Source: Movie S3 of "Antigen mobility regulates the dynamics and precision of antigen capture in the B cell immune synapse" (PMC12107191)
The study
The authors place primary naive mouse B cells (B1-8, from spleen) on glass-supported lipid bilayers carrying antigen on DNA tethers. They change the bilayer lipid to change how freely the antigen moves, and test how this affects the way B cells respond to antigen and take it up.

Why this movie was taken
It follows antigen extraction in live cells. Left panel: DOPC bilayer (low viscosity, mobile antigen). Right panel: DPPC bilayer (high viscosity, low-mobility antigen). The antigen, most likely the trivalent hapten NIP3 (the caption does not name it), is held by a DNA duplex that opens under about 10 pN of force. The duplex carries an Atto647N dye beside a quencher; opening it separates the two, so the dye becomes fluorescent and stays with the antigen. The grey scale is inverted: dark means more Atto647N signal. Widefield imaging, focused on the bilayer plane. One frame every 8 s; the printed clock (min:s) runs from 00:00 to 17:52. Scale bar 5 µm.

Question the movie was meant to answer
When and where under the cell is antigen pulled from its tether, and does this differ between the two bilayers?

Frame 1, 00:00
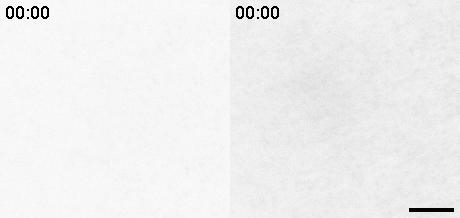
Naive B cells use their B cell receptors (BCRs) both to sense antigen on a surface and to tear it off for internalisation and presentation to T cells. In other work, BCR binding triggers Syk-dependent signalling, actin-driven spreading and then contraction; receptor-antigen microclusters move inward, and actin and myosin II forces help pull antigen into the cell. B1-8 receptors can recognise NIP, probably the antigen here. Each antigen hangs from a DNA duplex that opens at about 10 pN, freeing Atto647N from its quencher. Signal therefore reports tethers already ruptured, not bound antigen or momentary force, and the freed dye travels with the antigen. The lipid sets the contrast: antigen in fluid DOPC can be dragged and gathered, whereas antigen in viscous DPPC should resist lateral movement, which might change where and when force reaches the rupture threshold.

At 00:00 the tethers appear largely intact on both bilayers, since neither shows puncta, clusters or a sharp-edged contact patch of Atto647N. The DPPC side carries a higher diffuse background, perhaps from incomplete quenching, and within it a soft, cell-sized haze that fades outward without an edge. That haze is more likely out-of-focus light from a B cell just above the bilayer than extraction. No such patch stands out clearly on DOPC, so there the frame cannot tell whether a B cell has not landed or has touched down without yet rupturing tethers.

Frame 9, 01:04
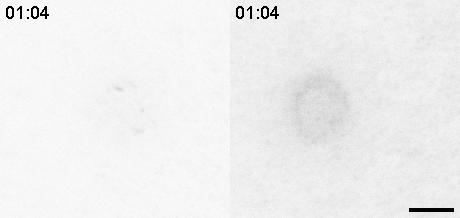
Both B cells now appear to have engaged their bilayers, and the DOPC cell shows the clearer first tether ruptures. Within about half a minute it produces sparse Atto647N puncta around an incomplete arc, and one edge punctum strengthens and persists, as expected if freed antigen stays in BCR microclusters. Probably actin-driven protrusions at the contact margin supply the first forces, exceeding 10 pN at only a few sites so far.

On DPPC, a blurred patch at 00:08 becomes an uneven ring that widens to roughly 6–8 µm by 01:04, consistent with a spreading contact. About three quarters of this light is already there at 00:16, before the ring widens, and the centre stays only slightly paler than the ring. Most of it is therefore more likely cell-associated haze than tethers torn by an advancing front, which should darken the contact progressively because rupture is irreversible. Some peripheral rupture cannot be excluded.

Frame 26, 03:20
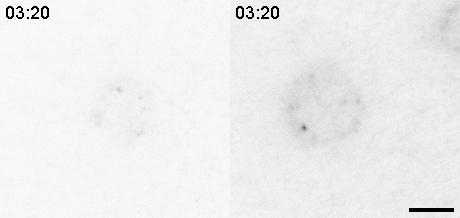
The DPPC cell has moved from spreading to pulling antigen free at discrete sites. Its contact widens to about 9 µm, mostly by 02:32, and the ring fills into a faint disc, fitting the view that the early ring was largely cell-associated light. Distinct Atto647N puncta emerge from about 02:08, several of them 2–3 µm from the contact centre and so inside its edge. One of these is present by 02:32, stays within about a micrometre and is much stronger at 03:20, probably a BCR microcluster where repeated pulls open many tethers. Weaker puncta come and go; since rupture is irreversible, freed antigen there may have moved, dispersed or left focus, and uptake is not shown. A second cell begins arriving nearby.

The DOPC cell gains only a few weak puncta, and its strongest, most persistent ones stay at the margin around a centre without clusters. A very faint, diffuse signal strengthens across its whole contact, from dispersed freed antigen, cell-associated light, or intact antigen that is incompletely quenched and gathering. Clustered, ruptured antigen is not yet moving inward.

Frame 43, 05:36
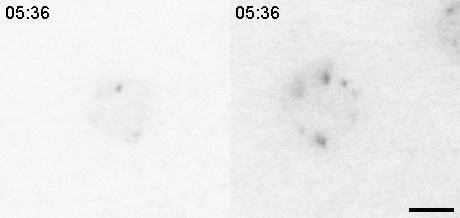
The DPPC cell is now freeing antigen at several sites and apparently beginning to carry some of it, while its contact centre stays nearly clear of clusters. A second marginal cluster appears by 03:52, sharpens strongly at 04:56 and stays bright to 05:28, too strong and lasting a rise to be flicker. A punctum on another flank is distinct only from 03:52 to 04:16, and a fainter, blurred patch and a small punctum also mark the margin by 05:36. The original punctum shifts about 1.5 µm between 04:08 and 04:32, blurs at 04:40, is sharp again until 05:04, then broadens and dims. Blurring suggests antigen lifting out of focus, perhaps in a membrane invagination or early endocytic compartment, but its first blur reverses within 8 s, and dispersal or loosening of the cluster could look similar. Ruptured antigen is off its tether, so actin and membrane movement can carry it even where intact antigen in viscous lipid should stay put. The neighbouring cell now shows puncta too.

The DOPC cell's main marginal punctum roughly doubles in contrast by 04:48 and a fainter one persists at the opposite margin, with no central gathering. Compaction could contribute, but some rupture probably continues at these few sites.

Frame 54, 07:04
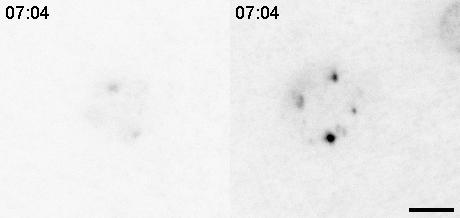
The DPPC cell is now concentrating its extraction at one marginal site. The cluster there, apparently the original punctum that had dimmed, is faint and blurred at 05:52, becomes sharp and intense by 06:08, strengthens further by 06:24 and stays strong to 07:04 apart from a brief loosening at 06:56. Freed-antigen light summed over the whole contact rises by about a third between 05:52 and 07:04, more than refocusing or merging alone should give. A burst of tether ruptures is therefore likely, perhaps driven by a local actin or actomyosin-rich structure pulling on many BCRs together.

The cluster on the opposite margin blurs and re-sharpens within 8–24 s while the strong one persists, so focus drift is unlikely; probably the membrane there moves up and down. This, with the return of the original punctum, weakens my earlier use of blurring as a hint of uptake. A diffuse patch also condenses, and small puncta appear successively along another margin, by sliding or new rupture. The centre stays clear, so clustering is local and peripheral.

The DOPC cell stretches its main punctum along the margin, compacts it by 06:48 and loosens it again within 8 s, without a lasting gain in freed antigen.

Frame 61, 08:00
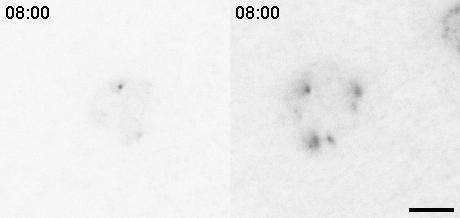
The DPPC cell is now redistributing freed antigen around its margin, with little sign of a new burst of rupture. One cluster travels about 2 µm between 07:12 and 07:28, roughly 0.1 µm/s, then slows. The patch on the opposite flank drifts the same way around the margin and tightens, and much of the strongest cluster's signal shifts that way by 08:00. A small punctum does not follow, so the contact is not rotating as a unit; circumferential actin flow or membrane movement is likelier.

The strongest cluster loosens abruptly by 07:28, partly regathers by 07:44, then spreads again. A neighbouring cluster stays sharp at 07:28, which argues for local membrane lifting or loosening of the cluster; opened tethers and bleaching cannot explain the partial recovery. My earlier view of extraction concentrating at one lasting site needs correcting: that focus was transient. Uptake remains unproven.

The DOPC cell compacts its diffuse marginal patch into a sharp punctum by 07:44, by regathering or modest new rupture. Both centres stay largely clear.

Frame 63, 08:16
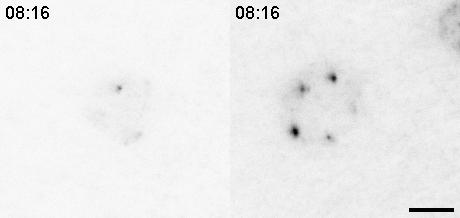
The DPPC cell is moving freed antigen quickly along its margin and refocusing it into compact clusters at the bilayer. The main lower cluster travels about 2 µm in 16 s, fastest in the first 8 s (roughly 0.2 µm/s), and tightens as it goes. The opposite-flank patch appears to shift about 3 µm the other way around the margin, becoming faint and blurred at 08:08 before sharpening strongly by 08:16, although a new rupture site cannot be excluded. Neighbouring puncta barely move.

Opposite directions weaken my earlier suggestion of a circumferential actin flow. More likely, separate membrane protrusions or folds carry BCR-bound antigen, lift and touch down again. Refocusing and compaction could explain much of the brightening, with added rupture possible. The neighbouring cell's puncta blur meanwhile, arguing against a simple whole-field focus change.

The DOPC cell keeps its main punctum and stretches its weaker patch along the margin, without a clear gain in freed antigen.

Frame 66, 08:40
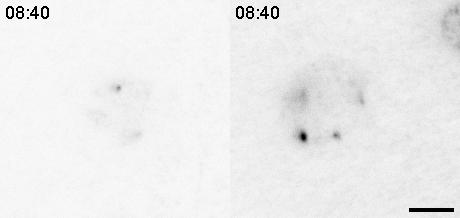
The DPPC cell is pulling freed antigen off the bilayer plane along one part of its margin while clusters elsewhere stay in contact. The upper cluster that had just sharpened slides about 1.7 µm toward its neighbour by 08:24 (roughly 0.2 µm/s), stretching and fading. By 08:32 both have lost their sharp cores, leaving diffuse haze. The lower clusters remain distinct, so local membrane lifting or dispersal is likelier than focus drift or bleaching. Uptake is possible, but similar blurring has reversed before.

The strongest cluster loosens by 08:32, then is compact again at 08:40, about 1 µm along the margin. The punctum ahead of it shifts similarly, and a streak on the far flank, if the same antigen, also advances. These clusters now move the same way around the contact, so I dismissed circumferential actin flow too readily; it or cell rotation may act intermittently.

The DOPC cell keeps its main punctum while its weaker patch fades slightly, so extraction remains sparse.

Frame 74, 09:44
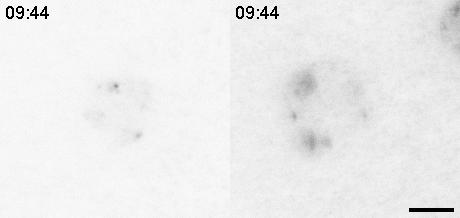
The DPPC cell now appears to be lifting its largest pools of freed antigen away from the bilayer. Its strongest cluster stays compact until 08:56, disperses abruptly by 09:04, regathers partly by 09:20, then blurs again. The upper cluster briefly sharpens at 08:48–08:56, then broadens into a disc nearly 3 µm wide while shifting about 1.5 µm along the margin. Freed-antigen light summed over the contact stays nearly level, so this antigen is spreading or leaving focus, not bleaching or disappearing. Small puncta sharpen on both flanks at 09:44, so membrane there still touches the bilayer and focus drift alone is unlikely, although the neighbouring cell also blurs. Membrane ruffling or invagination of BCR-antigen clusters fits best; early uptake is possible, but lateral dispersal is not excluded.

The smaller lower punctum approaches the main cluster, roughly halving their separation as both blur. This convergence argues against the whole-cell rotation I suggested, favouring local actin or membrane movements.

The DOPC cell keeps its main punctum and tightens its opposite patch into a weak punctum, still peripheral and with little sign of added rupture.

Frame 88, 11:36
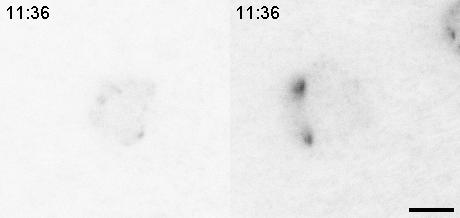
The DPPC cell repeatedly regathers and loosens its freed antigen, ending with two main pools on one flank. The lower cluster, blurred at 09:44, is compact and intense by 10:00 and stays so to 10:40. It disperses by 10:56, when the upper disc starts condensing, and partly regathers by 11:36. These opposite changes rule out one whole-field focus shift. Its apparent position moves about 1.5 µm with each blur and largely returns, so reversible membrane folding is likelier than antigen being left on the bilayer. The adjacent punctum separates again to about 3.5 µm, so the convergence I described was temporary. When it fades at 11:04 the lower pool's side gains similar light, so its antigen more likely joined that pool than was lost. An upper patch on the far flank also fades, by dispersal, lifting or uptake. Local actomyosin contraction may condense the clusters.

The DOPC cell slides its main punctum about 2 µm along the margin by 10:40, then loosens it by 10:48, leaving a weak spot near its start. Light over that stretch of margin barely changes and the opposite punctum remains, so the antigen has probably dispersed or lifted slightly, and bleaching or loss fits poorly. Only faint marginal spots follow, without central gathering.

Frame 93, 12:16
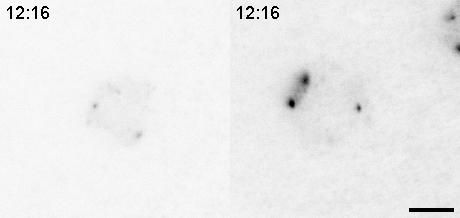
The DPPC cell is gathering freed antigen back into compact foci, most abruptly in the last 8 s. Its lower cluster loosens by 11:52, tightens at 12:00 and weakens at 12:08. By 12:16 that site is empty, and a more intense cluster sits about 4 µm along the margin, joined by a faint bridge to the upper pool. If it is the same antigen, it travelled at about 0.5 µm/s, faster than earlier moves, so antigen pulled from the upper pool or growth of a small punctum between the two sites is also plausible. Light summed over that flank hardly changes in this step, so antigen already freed accounts for most of it and little new rupture is needed. A membrane fold touching down under local actomyosin contraction could do this.

On the far flank, haze resolves into weak puncta by 12:00, then one sharp focus. Some signal that faded there may therefore have only lifted or dispersed. The neighbouring cell barely changes from 12:08 to 12:16, arguing against whole-field refocusing.

The DOPC cell condenses a sharp marginal spot by 11:44, close to where its main punctum loosened, so this is probably the same antigen regathered; it shifts slightly and persists. Visible extraction stays sparse and peripheral.

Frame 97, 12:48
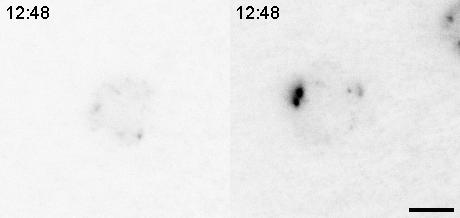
The DPPC cell is drawing its two largest pools of freed antigen into a nearly merged marginal focus. The faint bridge is gone by 12:24 as both pools become more compact and intense. The upper pool then slides about 1.3 µm, mostly after 12:32 (roughly 0.07 µm/s), toward a lower cluster that shows little net movement. Their separation falls from about 3 to 1.2 µm, suggesting that one membrane patch is pulled toward a more anchored one, probably by local actomyosin contraction. Condensing and refocusing the bridge antigen could account for much of the darkening, with some new rupture possible.

On the far flank, the sharp focus dims within 8 s; a weak punctum, perhaps its remnant, creeps along the margin, joined by a blurred patch. These opposite changes again argue against whole-field refocusing; local lifting or dispersal fits, but uptake remains unproven.

The DOPC cell's newer marginal spot spreads and fades by 12:32, while its opposite punctum persists. Neither cell gathers antigen centrally.

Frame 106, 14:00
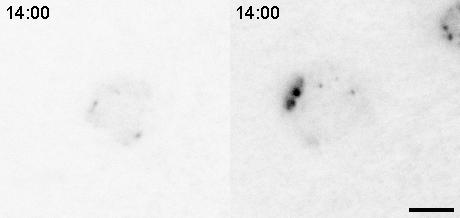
The DPPC cell is holding its freed antigen as two separate marginal clusters, so the merger I suggested does not happen. Their separation grows from about 1.1 to 1.6 µm by 13:20, falls back to about 1 µm at 13:28, reopens to about 1.7 µm by 13:44, then shortens slightly. This suggests two BCR-antigen assemblies on a shared or linked membrane structure, whose pull tightens and relaxes within seconds. From 13:36 the upper cluster extends a fainter tail along the margin, away from its partner, and by 13:52 the lower one becomes paler and mottled while the upper keeps a compact core. That asymmetry fits local actin remodelling or membrane lifting better than focus drift; fragmentation before uptake is possible but not shown.

On the far flank, the blurred patch fades by 13:36, while the punctum beside it barely moves. A weak upper punctum sharpens by 14:00 and faint haze appears along the lower margin, too little to show a new rupture burst.

The DOPC cell condenses a marginal patch by 13:12, then draws it into a short streak; its opposite punctum persists. Both centres remain largely clear.

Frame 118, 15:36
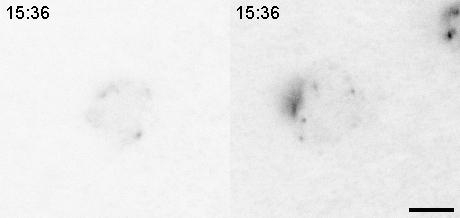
The DPPC cell is remodelling its main store of freed antigen and, by 15:36, probably lifting most of it off the bilayer. The lower cluster shifts about 0.9 µm inward by 14:32, then both clusters loosen, join into one streak at 15:04 and part again by 15:12, another short-lived merger. By 15:20 the lower end is a compact focus while the upper end is haze; 16 s later the focus has dispersed too. Membrane folding under local actomyosin contraction, or an invagination, fits this sequence. The flank still keeps about nine tenths of its freed-antigen light at 15:36, so the antigen has spread or left focus but has not gone; this could precede uptake, but similar blurring has reversed before.

A small punctum beside the pool moves about 1 µm along the margin by 15:04, then stays sharp, and lower marginal haze gives way to another punctum. With the neighbouring cell's cluster also sharp, whole-field defocus is unlikely. These puncta may be fragments of freed antigen or new, modest rupture.

The DOPC cell loses its short streak by 14:32 and briefly condenses an upper marginal spot at 15:20, while its persistent punctum stays. Neither cell gathers antigen centrally.

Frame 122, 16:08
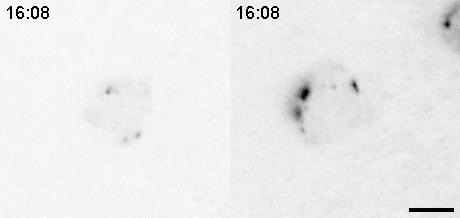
The DPPC cell brings its main store of freed antigen back into compact clusters at the bilayer, so the lifting I inferred at 15:36 was reversible and did not end in uptake of that pool. The haze draws into a streak by 15:44 and a dense upper focus by 15:52, which loosens slightly, then tightens by 16:08 as a lower cluster reappears about 2.3 µm away. Membrane touching down while local actomyosin condenses BCR-antigen clusters would explain this.

A far-flank punctum, weak but sharp until 16:00, becomes an intense streak about 1 µm long within 8 s. No comparable haze preceded it there, so a burst of new tether rupture is plausible, though antigen descending from above could contribute. A small punctum between the two flanks travels about 2 µm toward it, mostly after 15:52, while staying weak, suggesting that transport and strong clustering can be separate.

The DOPC cell sharpens an upper marginal spot by 15:52 and gains a weak punctum beside its persistent one by 16:00, by regathering or modest rupture. Both centres stay largely clear.

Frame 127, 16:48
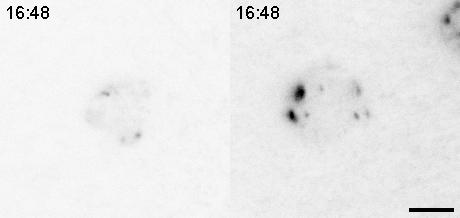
The DPPC cell keeps reworking its freed antigen, splitting one cluster while it reforms two dense ones. The far-flank streak divides by 16:16 into a strong punctum and a weak satellite, which drifts about 1 µm further away by 16:32. The strong punctum persists until 16:40, then fades within 8 s as two weak puncta appear almost 3 µm along the margin. One may be the satellite returning to focus; the other could be a fragment or modest new rupture. Because this signal vanished as fast as it appeared, membrane touchdown now rivals my rupture-burst explanation.

On the opposite flank, the upper cluster turns pale and mottled by 16:32–16:40, then recondenses at 16:48; the lower one condenses from 16:40 and shifts outward, while a small inner punctum barely moves. With the far flank blurring as these sharpen, local membrane or actomyosin remodelling fits better than focus drift.

The DOPC cell's weak second punctum disperses and returns, without clear extra rupture. Neither cell gathers antigen centrally.

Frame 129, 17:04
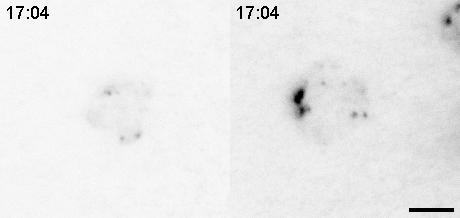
The DPPC cell is drawing its two dense pools of freed antigen together again, closing their separation from about 2.6 to 1.6 µm, mostly after 16:56. The lower cluster does most of the travelling, about 0.8 µm in the last 8 s (roughly 0.1 µm/s), and reaches the small inner punctum, which also shifts. As it arrives it turns pale and mottled, while the upper cluster lengthens and stays dense. Local actomyosin contraction folding one membrane patch toward another would fit; antigen may pass into the upper pool, but the lower one could equally be lifting or dispersing. Earlier approaches reversed, so lasting fusion cannot be assumed.

On the far flank, the remnant of the strong cluster fades to haze, whereas the two weak puncta persist with nearly constant spacing. They are therefore more than flicker, though fragments and modest rupture remain indistinguishable.

The DOPC cell keeps its paired puncta, the weaker one now sharper, without a clear extraction gain. Both centres stay largely clear.

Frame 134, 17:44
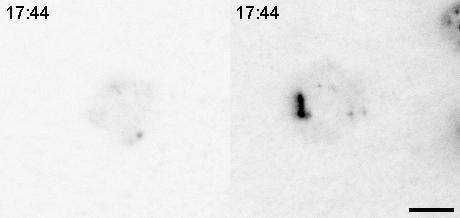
The DPPC cell links its two dense pools of freed antigen into one continuous streak about 2.5-3 µm long along the margin. The lower cluster is diffuse at 17:12, recondenses from 17:20 to 17:36, and is joined to the upper one within the last 8 s. Their centres stay about 1.6 µm apart until then, so the gap fills rather than closes. Alignment of BCR-antigen clusters along a membrane fold, probably under actomyosin tension, fits this, as does bridge antigen returning to focus; new rupture is possible, but the saturated signal hides any gain. The lower cluster's recovery weakens my suggestion that it was passing its antigen into the upper pool. Similar linkages have come apart before.

On the far flank, haze fades after 17:20 and the paired puncta weaken with varying spacing, so antigen there probably lifts or disperses.

The DOPC cell's upper spot reverts to haze by 17:12. The weaker of its paired puncta fades, briefly returns as a short streak at 17:36, then fades again, while the main punctum persists. Neither cell gathers freed antigen centrally.

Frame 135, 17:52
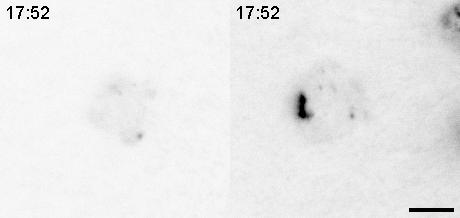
The DPPC cell keeps its main store of freed antigen joined along the margin as the movie ends. The streak keeps its length and the short inward spur at its lower end, and is no clearer evidence of new rupture, so a membrane fold or ridge holding BCR-antigen clusters in line is still the likeliest reading. On the far flank the inner punctum sharpens slightly while its partner fades to haze, within the range of earlier local lifting and touchdown. The DOPC cell keeps its main punctum, a little paler, with only faint haze beside it.

Across the 18 minutes, the DPPC cell freed antigen into far stronger clusters, starting at discrete sites from about 02:08 and reaching roughly four fifths of its final freed-antigen light by 08:00; much of what followed was redistribution. The DOPC cell made only a few weak clusters, but its contact-wide light more than doubled from 01:04, centre included, so dispersed freed antigen or poorly quenched gathering antigen may add to what its puncta show. Clusters in both lay mainly toward the periphery, without central gathering. Low antigen mobility probably lets pulling forces build to the rupture threshold, while fluid antigen yields sideways. This is one main cell per bilayer, however, and internalisation is never directly shown.

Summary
B cells bind antigen through BCRs and pull on it with actin- and myosin-dependent forces (known from other work; neither is imaged here). Here Atto647N appears when a tether opens and then stays with the antigen, so it reports past rupture, not current force. At 00:00 neither bilayer shows puncta. By 01:04 the DOPC cell has a few marginal puncta; the DPPC cell spreads to about 9 µm by 02:32, with discrete rupture sites from about 02:08. It builds several strong clusters around its margin by 05:12–08:00, with a likely rupture burst at 05:52–07:04 and roughly four fifths of its final freed-antigen light present by 08:00. The clusters slide, loosen and regather within seconds. By 11:36 two pools dominate one flank; they disperse at 15:36, return by 16:08 alongside a sharp far-flank streak, and form one continuous streak by 17:44–17:52. The DOPC cell keeps only one to three weak marginal puncta; its main one loosens by 10:48 and probably regathers nearby at 11:44. Its faint contact-wide signal meanwhile more than doubles. Local membrane folding under actomyosin tension probably drives the DPPC rearrangements. Uptake is never directly shown.

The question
The movie answers this partly. Where: clustered freed antigen lies mainly toward the contact periphery in both cells, around a centre without clusters (08:00, 11:36, 16:08, 17:52), although the first DPPC puncta lie 2–3 µm from the centre, inside the edge. When is less certain: first puncta appear by 01:04 on DOPC and about 02:08 on DPPC, but landing times differ. Summed light helps: on DPPC it climbs mainly before 08:00, while most later darkening is regathering or refocusing. The bilayers differ mainly in clustering, with far stronger clusters on DPPC (08:00, 17:52), and a second, partly visible DPPC cell also builds strong ones. In the companion single-particle movies, complexes mostly stay in place over half a second on DPPC but not on DOPC, so low mobility letting force build on tethers is a reasonable but inferred mechanism. Enzymatic release, reported for B cells on stiff substrates (PMC6917489), is not excluded. One main cell per bilayer, incompletely quenched background, clipped dark clusters and possibly unequal display scaling limit the comparison.

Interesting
First, DPPC clusters disperse and recondense within 8–24 s (15:36 to 16:08) while others stay sharp, and the flank keeps about nine tenths of its light. Membrane carrying freed antigen may repeatedly lift and touch down before any uptake; B cells elsewhere lift antigen several hundred nanometres at actin foci (PMC6917489). Reversibility is well supported, the cause only moderately. Imaging membrane, F-actin and antigen together by TIRF and light-sheet, with and without blebbistatin or CK-666, would test it.

Second, clusters of freed antigen never gather centrally, unlike the central accumulation described on bilayers and the central extraction seen on gels (PMC6599028). Yet the diffuse signal under the DOPC cell rises everywhere, so intact or dispersed antigen may still gather there. I am confident for clusters in these cells, unsure otherwise. An always-on second dye on the antigen would show total antigen and rupture fraction.

Third, the DPPC cell shifts from several marginal sites (08:00) to one dominant flank (11:36, 17:52). This could reflect polarised actomyosin or centrosome position, or chance; confidence is low. Imaging the centrosome and myosin II in many cells, then perturbing centrosome docking, would tell.

